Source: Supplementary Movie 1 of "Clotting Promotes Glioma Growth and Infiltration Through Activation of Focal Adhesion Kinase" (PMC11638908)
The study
The authors embed human glioblastoma cell lines and patient tumour cells in three-dimensional gels of fibrin, clotted plasma or Matrigel (a basement membrane matrix), and compare how the cells behave in each. They also study integrins and focal adhesion kinase, and tumours in mice.

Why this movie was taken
It is part of the live imaging of cell lines in the different gels. It shows U87MG human glioblastoma cells on day 1 after embedding in fibrin; companion movies show later days, other cell lines and Matrigel. No drug or gene knockdown is mentioned for this movie. The fibrin gel was made from purified human fibrinogen (2 mg/mL) clotted with thrombin and calcium, and covered with medium. Single panel, phase contrast, greyscale, no fluorescent marker. The methods give one image every 10 min over 3 days; the exact start time of this clip is not stated, and no clock or scale bar is visible in the frames supplied.

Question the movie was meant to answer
What, if anything, happens to the shape, position and number of U87MG cells during the first day in a fibrin gel?

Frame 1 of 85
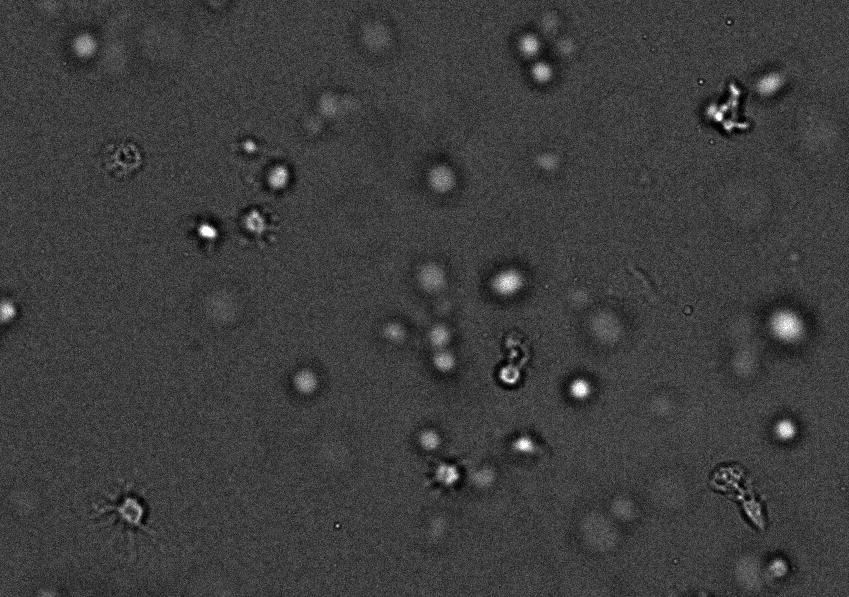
These U87MG glioblastoma cells are suspended singly in a fibrin gel, the fibre mesh that thrombin makes from fibrinogen in a clot, and some have already begun to engage it. Cells arrive rounded after detachment. In other work, integrins such as αvβ3 bind RGD sites in fibrin and signal through focal adhesion kinase and Src, while actin pushes out protrusions and myosin pulls on the fibres; cells may also lyse fibrin through plasmin. The movie asks whether, over the first day, such contact leads this line to spread, migrate or divide, or whether the cells stay round.

Most cells are still compact and solitary, though many lie above or below the focal plane, so their blurred discs cannot show whether they have fine processes. Among the sharper cells, several carry short spikes around the body, and one toward the lower left extends thin radial processes, probably actin-based probes gripping fibres in several directions without a dominant front. Another near the lower right is tapered and lies against a granular partner, suggesting early polarisation. A few knobbly, beaded bodies could be blebbing, dying or clustered cells. The fibres themselves are unresolved, so adhesion and traction are inferred, and one frame cannot show movement.

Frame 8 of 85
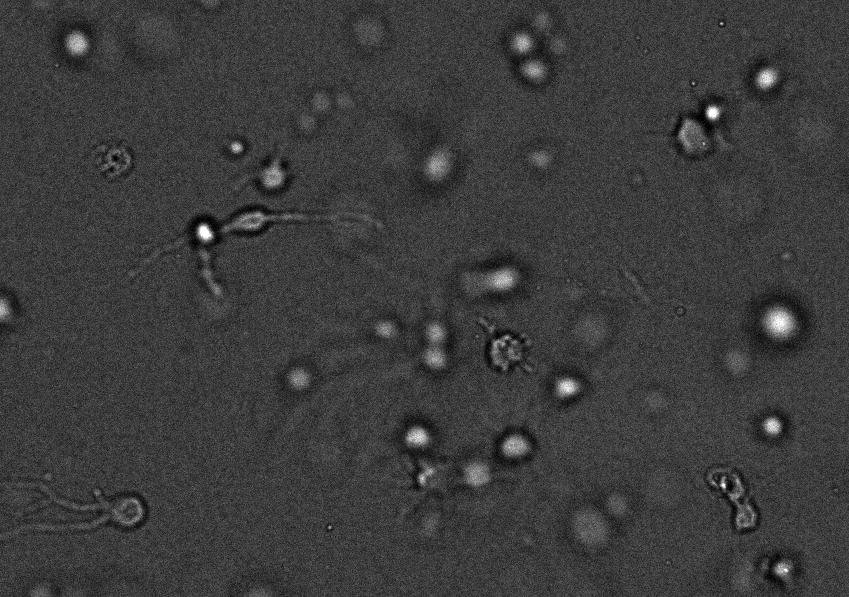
The U87MG cells are turning exploratory spikes into long, selective processes, so the gel is probably giving them something to grip. The lower-left cell first lengthens its thin radial probes into a fan, mostly on one side; by this frame it has a rounded body with a few thick, long arms pointing the same way. It has gained the dominant direction it lacked earlier, perhaps because protrusions with firm integrin contacts are stabilised and the rest retract. The spiky cell at upper left is now a spindle with a long process, and its bright neighbour has put out two slender extensions. The beaded body at upper right compacts, then becomes a polygonal cell beside a small round body, making death of the whole structure less likely.

Most of this appears between frames 7 and 8, when cells that do not touch all change at once. The companion day-1 films, Matrigel included, jump at the same frame, so the recording almost certainly paused: the choice of arms went unseen, and speeds across it are unsafe. Faint arcs near the centre could be unfocused processes or strained fibrin. Many cells remain round; no division is clear.

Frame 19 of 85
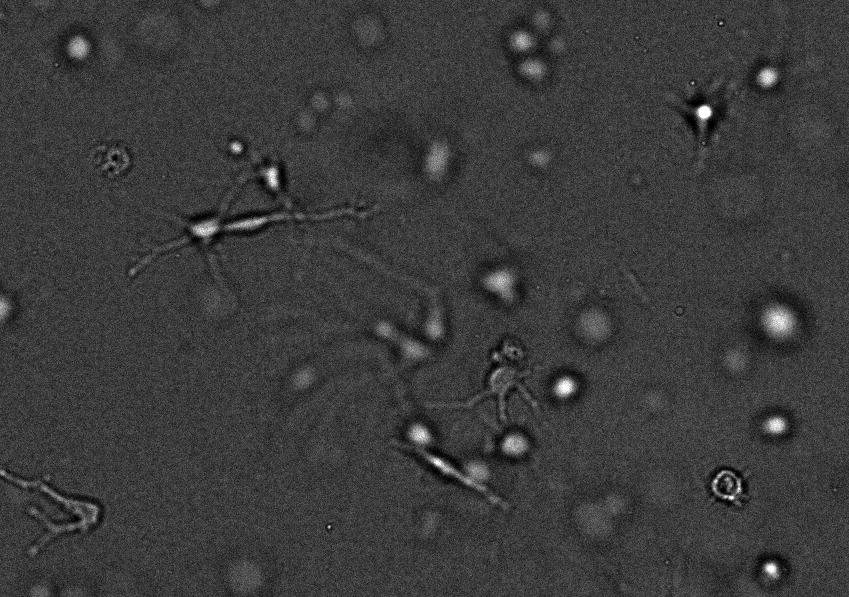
The U87MG cells are moving from probing to pulling themselves through the fibrin. The lower-left cell's body turns from round to angular and advances by about one body diameter toward its arms, which branch and shorten. This fits anchored tips with actomyosin hauling the body forward, though traction itself is not visible. The bright round cell in the upper-left pair flattens into a branched body, while the small cell above sends processes across the pair. Below centre, a small stellate cell becomes a straight spindle after trying several directions.

The central beaded body first puts out a process, then a smooth, many-armed cell emerges, leaving a small granular cap. At lower right the reverse happens: the tapered partner, still joined to its granular neighbour, shrinks to a small sharp bead and is drawn in within one step, leaving a smooth rim around granular contents. Each beaded structure may therefore be one live cell that pushes out and withdraws a smooth lobe, with the granules being vacuoles or swallowed debris; a live cell attached to a dying one would look similar. The unchanged upper-left one could be dead.

At upper right, the polygonal cell draws up to its round companion as a compact, spiky star, which could be contraction, overlap or pre-division rounding. No division is clear, and many cells remain round.

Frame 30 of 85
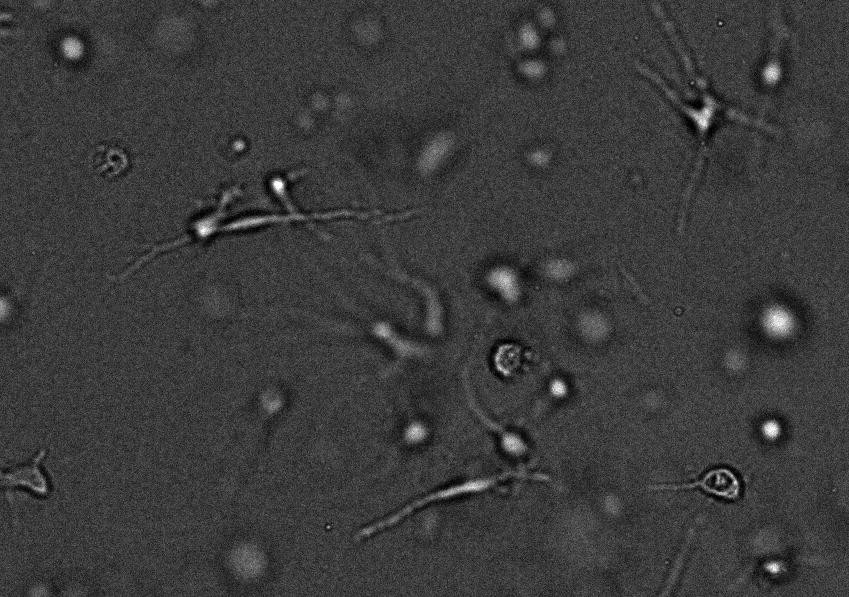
The U87MG cells are now steering by replacement: they withdraw established arms and build new ones along other axes, so fibrin contacts look reversible. The spindle below centre shows this best. It shortens along its old axis, spreads into a broad, branched body, then lengthens one arm and re-forms as a longer spindle at a steep angle to the first. The lower-left cell keeps advancing toward its arms while exchanging them. This probably reflects adhesion turnover, with actomyosin retracting released arms while actin grows others.

The upper-right star extends several long arms, which argues against my suggestion of pre-division rounding. The lower-right granular ring becomes a teardrop with one process, so it is a live cell, and granularity alone does not mark dying material. The central many-armed cell withdraws its arms, draws back into its granular cap and ends as a round body; retraction, early stress or pre-mitotic rounding could explain that. Below it, a previously round cell sends out a long, curved process, so cells engage the gel at different times. No division is clear.

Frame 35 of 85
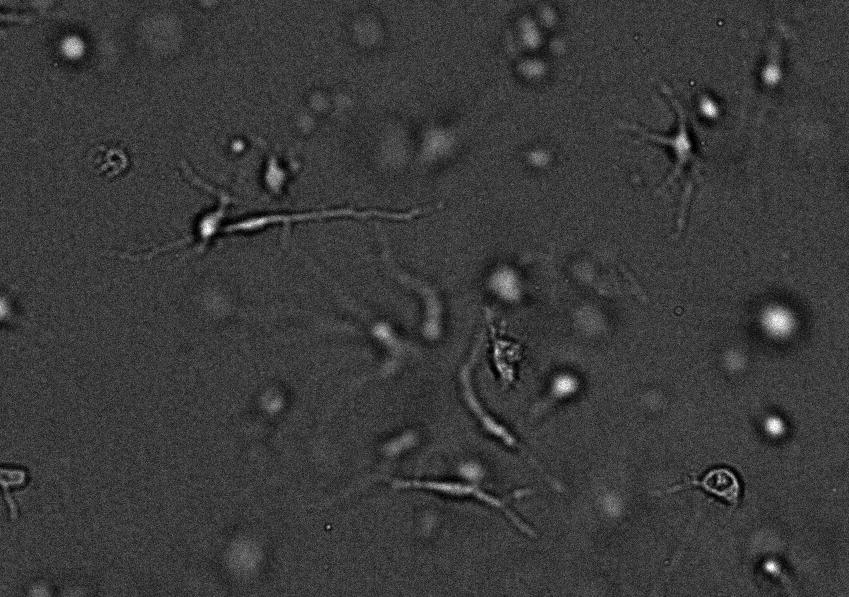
The U87MG cells are recruiting more of their body into movement along processes that already exist. Below centre, the round cell with the curved process becomes a spindle lying along that curve, mostly in the last step, and puts a thin process out of its opposite end. The anchored process probably acts as a track that actomyosin squeezes the body into. A round neighbour beside the lower spindle also elongates, while the spindle itself shortens, pivots and regrows with a forked end, continuing the arm replacement seen earlier.

The central granular cell becomes spiky, then smooth, then angular with a new process, so its rounding was reversible retraction, not preparation for division.

At upper right, the star shortens its arms and resolves into a stellate cell and a small, bright round body. Because arms persist throughout and the two are so unequal, its earlier companion separating is likelier than division, though division cannot be excluded. The beaded upper-left body and many round cells remain unchanged.

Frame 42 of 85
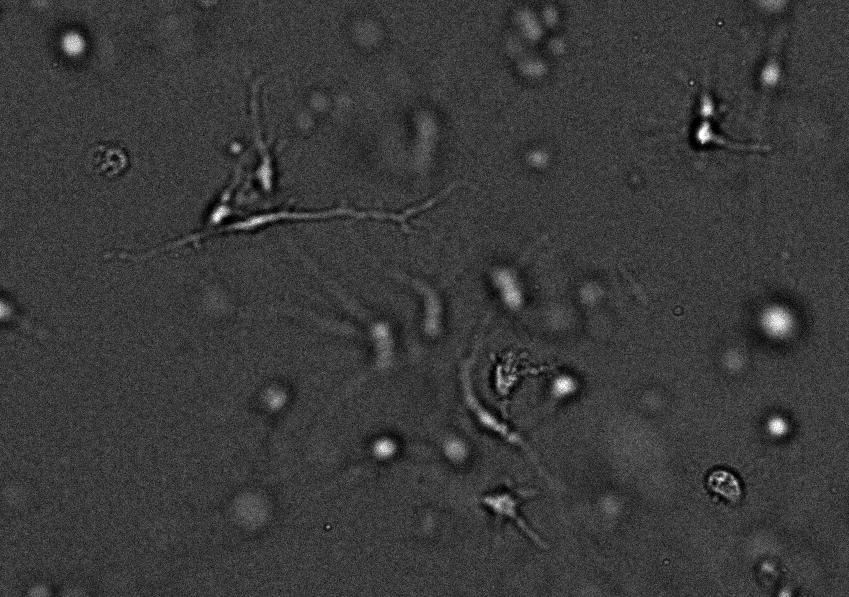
The U87MG cells are now showing the rear-release half of the movement cycle. The lower spindle keeps its long trailing arm for one more frame, then loses it within a single step; its body gathers at the forked end with a knobbly outline, and it later withdraws most of one fork arm. Such abrupt collapse suggests that rear adhesions failed under actomyosin tension, letting the cell recoil toward its surviving anchors. The upper-right star likewise drops its arms on one side, shifts toward its companion and extends a new arm opposite. The companion tapers and sprouts a process, so it is probably a live cell.

The lower-left cell now crosses the edge of the field, having travelled about five body diameters since frame 8, so for some cells arm turnover adds up to real migration. Spreading also continues: the small cell above the upper-left pair sends out a long, upright process, while the long spindle forks at its tip. Conversely, the elongated neighbour near the lower spindle and the lower-right teardrop round up. The central granular cell keeps changing shape and ends ragged, with a beaded extension; retraction or early fragmentation could explain this. No division is clear.

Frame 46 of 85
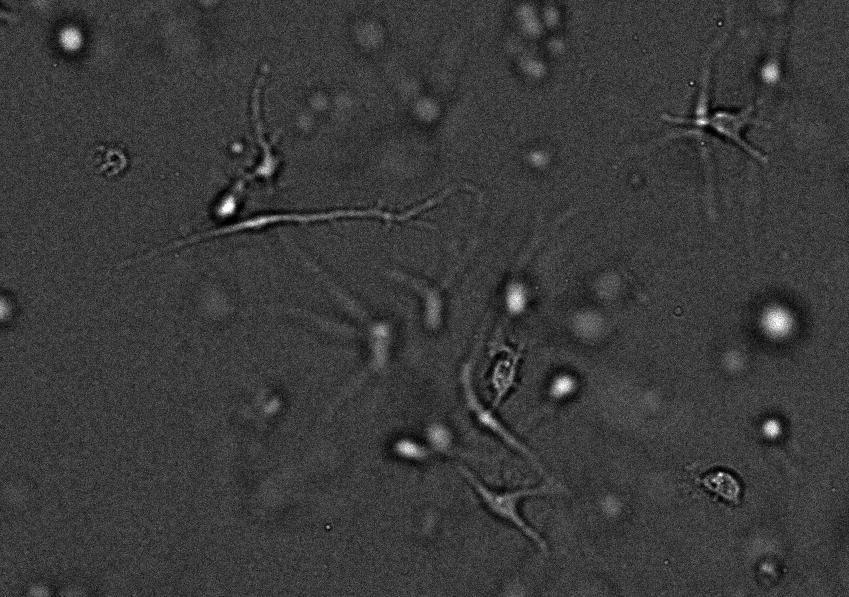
The U87MG cells are recovering from contraction by re-spreading from the anchors they kept, so rear collapse looks like one phase of a cycle rather than loss of grip. The lowest cell contracts to a bright, rounded body while still holding its lower arm, then flattens and, in the last step, stretches into a three-armed cell. That arm probably keeps its integrin contacts while actin drives new arms elsewhere. The upper-right star does the same: its body rounds, then sends long arms out on several sides.

Left of the curved spindle, two round cells draw together; the left one travels further and elongates. Processes gripping shared fibrin could pull them together, though chance crossing is possible.

The central cell regains a smooth outline, elongates and ends with short spikes at both ends, which weakens my suggestion of fragmentation. The lower-right granular cell sprouts fine processes again. To the right of centre, one blurred body fades as its neighbour strengthens; both were present before, so these are probably separate cells at changing depths rather than a division.

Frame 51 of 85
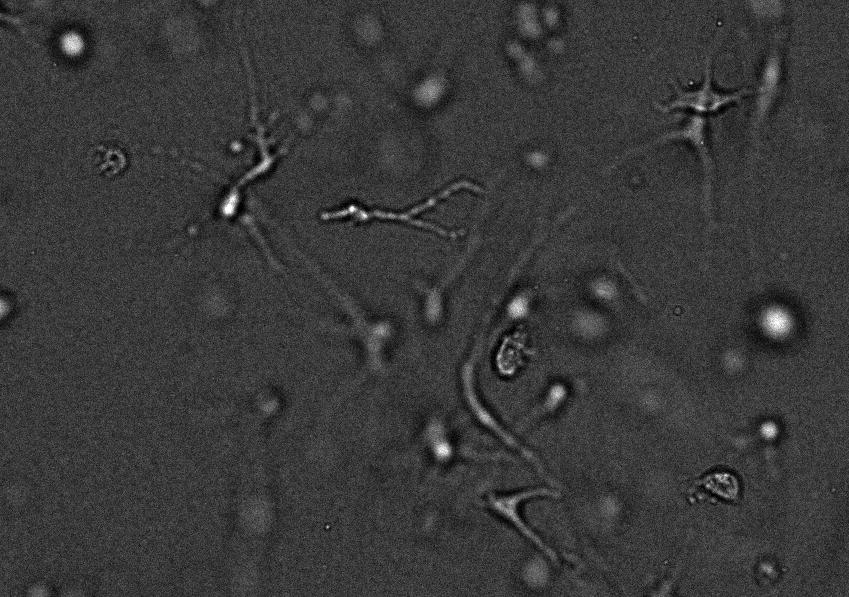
The long U87MG spindle near the upper-left pair now releases its rear, strengthening the case for abrupt detachment. It holds its trailing arm for two more frames, loses it in a single step, then draws a newly knobbly body toward the fork, whose tips stay nearly fixed. Probably the front integrin contacts outlast the rear ones under actomyosin tension, and the knobbles are surplus membrane gathered by recoil. The lowest cell drops its upper-left arm as suddenly.

At upper right the star and its companion, two bodies since about frame 33, uncross after a brief overlap and shift past each other as branched cells of similar size. The companion has itself spread and keeps a long process on each side, so two cells share this cluster and no division is needed to explain them. The bright round cell on their far side elongates into a spindle, so it too is alive and engaging the gel.

Recruitment continues: the round cell right of centre tapers along a process, and the bright upper-left cell sends arms outward. The central granular cell retracts and roughens again.

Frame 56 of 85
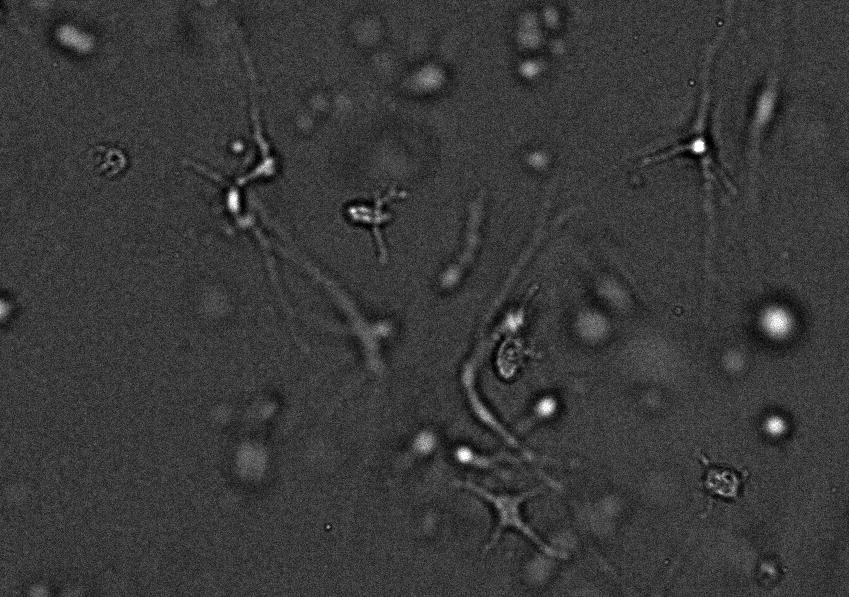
One U87MG cell may be dividing: the isolated, bright round cell at far upper left elongates, then pinches into two similar, touching lobes that last three frames. This fits cytokinesis, but the pair is out of focus, so chromosomes and final separation cannot be seen. A neighbour's thin process, reaching in from the edge of the field, comes close to the cell as it elongates and then withdraws, so stretching by that contact is an alternative.

The forked spindle corrects my last note: front contacts do not always outlast rear ones. Its fork arms collapse toward a nearly stationary, knobbly body, which later grows arms on new axes. Probably those contacts released before actomyosin could pull the body forward. The lowest cell contracts into a smooth crescent, then abruptly re-spreads as a four-armed star, repeating the cycle.

Elsewhere, bodies follow their processes. One of the two round cells that drew together moves along a process toward the curved spindle, leaving its neighbour, so their approach did not make a lasting pair. The upper-right branched cells converge on one small, bright centre; overlap or rounding could explain this.

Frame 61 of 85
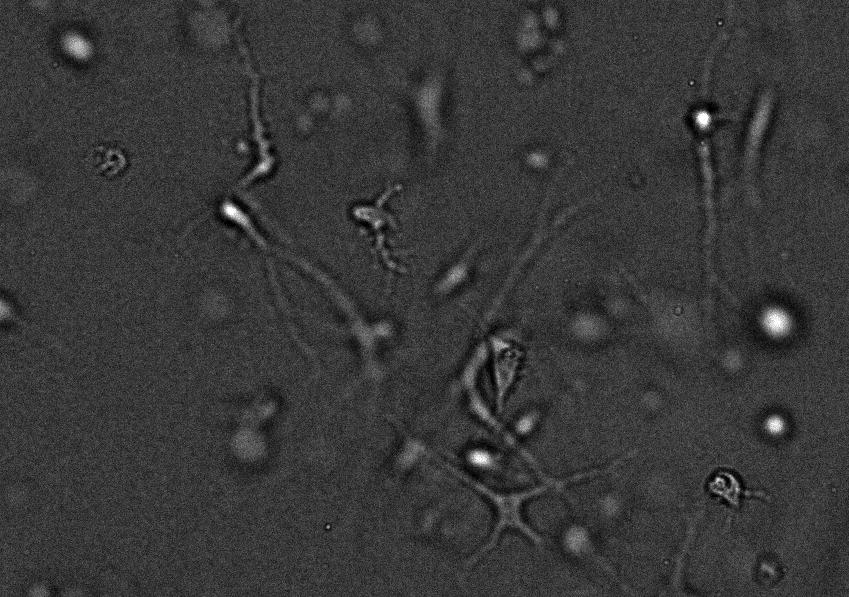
The U87MG cells mostly gain reach rather than distance here. The lowest cell's body barely moves while its upper-left and right arms lengthen, mainly by frame 58, and later its lower-right arm shortens as the lower-left one grows. Probably opposing integrin anchors balance actomyosin pull, so the body is held between them.

Where anchors are unequal, shape follows the survivors. The lower cell of the upper-left pair withdraws its left arms, then narrows into a teardrop aligned with its remaining processes. The upper-right star flattens, then in one step loses its side arms and becomes a bright, round body aligned with long processes above and below; contraction, pre-mitotic rounding or overlapping cells could explain this.

My far upper-left division is now doubtful: the two lobes became a single round body by the next frame, so reversible elongation is likelier, though daughters could be stacked in depth. A previously round cell near the top stretches into a spindle, so recruitment continues.

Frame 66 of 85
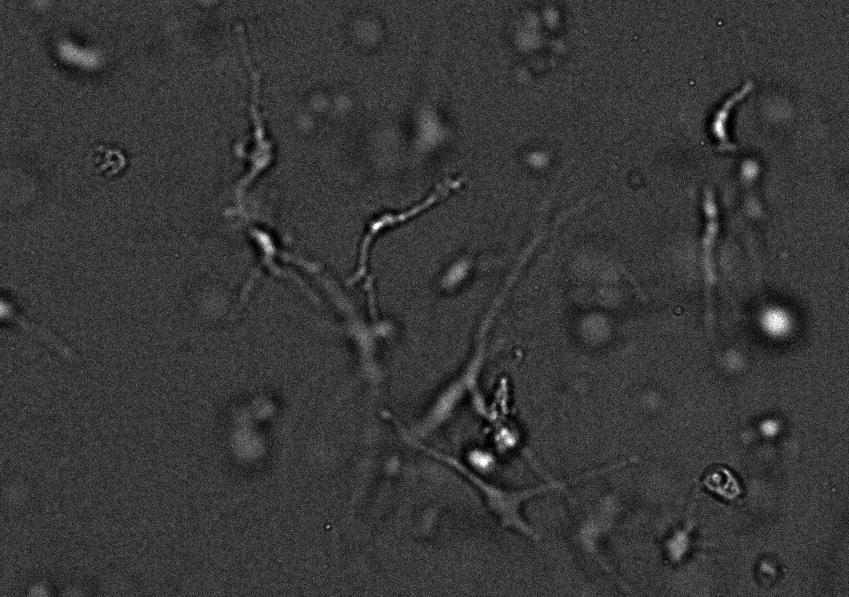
Several U87MG bodies now travel along processes they had already laid down. The round cell right of centre, tethered by a process for many frames, completes a slide of about three body diameters along it and stops at the tip of the granular cell's tail, its bright body turning knobbly. Near the lower right, a cell enters along a thin process that preceded it, then contracts into a spiky body. Probably actomyosin moves the body toward the firmest integrin anchors while weaker contacts release.

The curved spindle shortens its lower end and seems to gain a thick branch toward the lower left. That branch first appeared as a separate faint body just as the bright round cell above the granular cell flattened and vanished, so a second cell crossing the spindle is likelier. The granular cell shrinks downward into a beaded strand, leaving a small knob at its old upper end, which suggests membrane torn off at an adhesion.

The bent, formerly forked cell near the upper-left pair spans sideways, then within two frames drops its left arm and becomes a smooth, curved spindle on a new axis, so its knobbly collapse was reversible. At upper right, the long lower process separates as an independent rod, probably the second cell of that cluster, although a shed process is possible. The far upper-left cell elongates again, leaving division unproven.

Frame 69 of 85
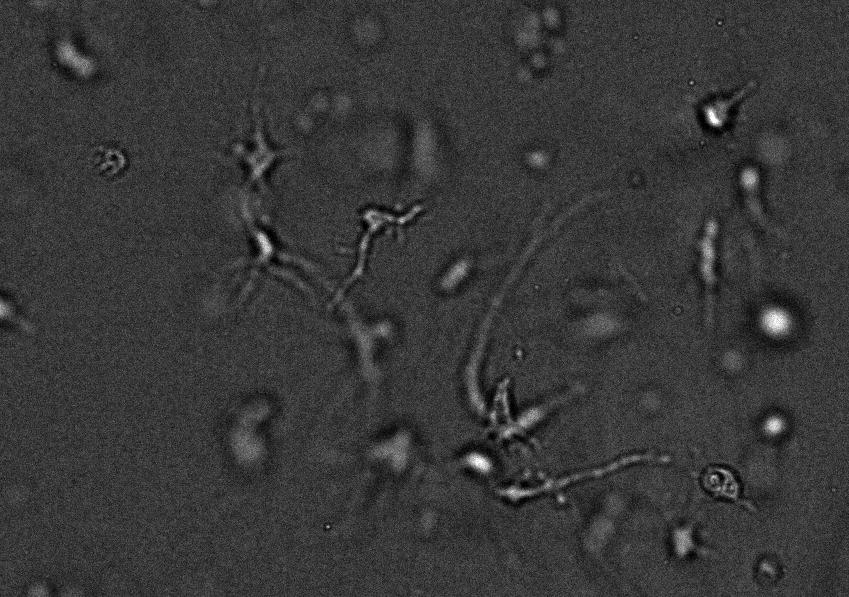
U87MG cells are shedding side anchors and gathering along the one that holds. In the lowest cell, the lower arm first lengthens while the body narrows; in the next frame that arm and the upper-left arm are gone, leaving a smooth spindle along the right arm. Its rear then advances and turns knobbly, with bead-like blebs or fragments alongside. Probably those integrin contacts failed under actomyosin tension, and recoil bunched surplus membrane. The bent cell beside the upper-left pair similarly extends one lower fork arm, then shortens its upper arm.

The apparent branch of the curved spindle now separates as an independent body and drifts toward the blurred cell at lower left, so it was a second cell passing across; the spindle keeps its bend.

The granular cell breaks into beads for a frame, then re-forms as a small triangular body about one body length below the knob it left, which stays fixed in the gel. Its fraying was therefore part of a move, not death. Its knobbly, bright neighbour stretches into a rod with a long process pointing back the way it came, so it too is alive. The upper-right bright cell contracts again without dividing.

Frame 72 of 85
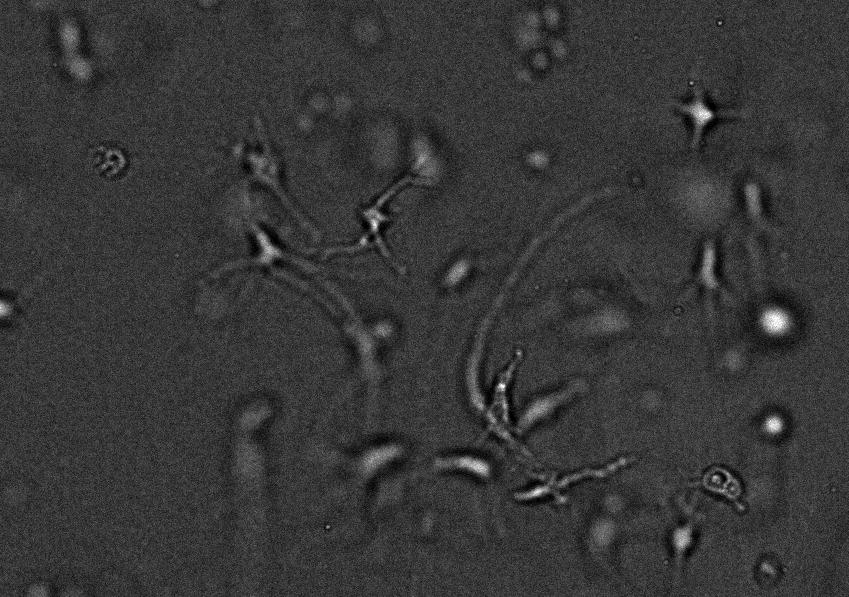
The U87MG cells are re-probing after contraction, quickly replacing released arms. The bent cell beside the upper-left pair sends a straight process toward that pair, lengthens it for one more frame, then loses that course. It ends as a compact three-armed star, with one arm reaching the pair at a lower angle. Its body barely moves, so protrusions are probably testing integrin contacts before actomyosin commits the body; attraction to its neighbours is possible but unproven.

The upper-right bright cell opens from a round body into a four-armed star in one step, again without dividing. The rod below it grows forked processes, so it is a cell and not a shed process. The lowest cell shortens its right arm, so the anchor I said was holding is not permanent.

Near it, the bright round cell elongates leftward and its blurred neighbour flattens into a crescent. The far upper-left cell looks two-lobed again, but division remains unproven.

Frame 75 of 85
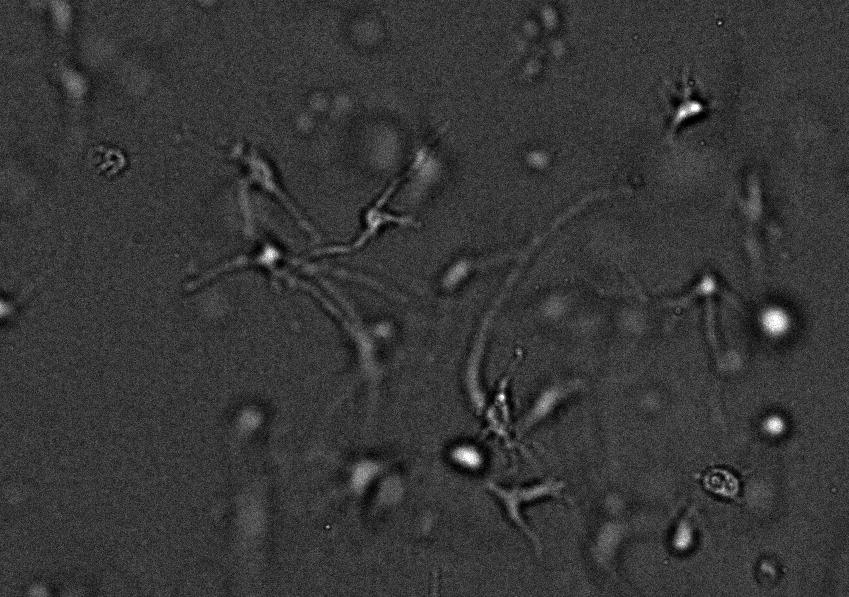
Two U87MG bodies at far upper left now draw clearly apart, each tapering away from the gap, so I was wrong to favour reversible elongation of one cell: there are two cells here. Earlier pinching makes division plausible, but two overlapping cells that later separate would look the same, and both are out of focus.

Elsewhere, contraction and re-spreading alternate. The lowest cell keeps shortening its right arm, flattens into a crescent, then puts out a new lower arm; its bright neighbour instead withdraws its leftward tail and rounds up. The upper-right star loses its arms in one step and soon regrows short spikes. Below it, the rod gathers its body at the fork as the processes lengthen, probably because actomyosin pulls the rear toward integrin-anchored arms.

The lower cell of the upper-left pair lengthens arms on both sides while its body stays put, as if held by opposing anchors. The beaded cell beside the curved spindle frays into short strands at its lower end; retraction or fragmentation could explain this.

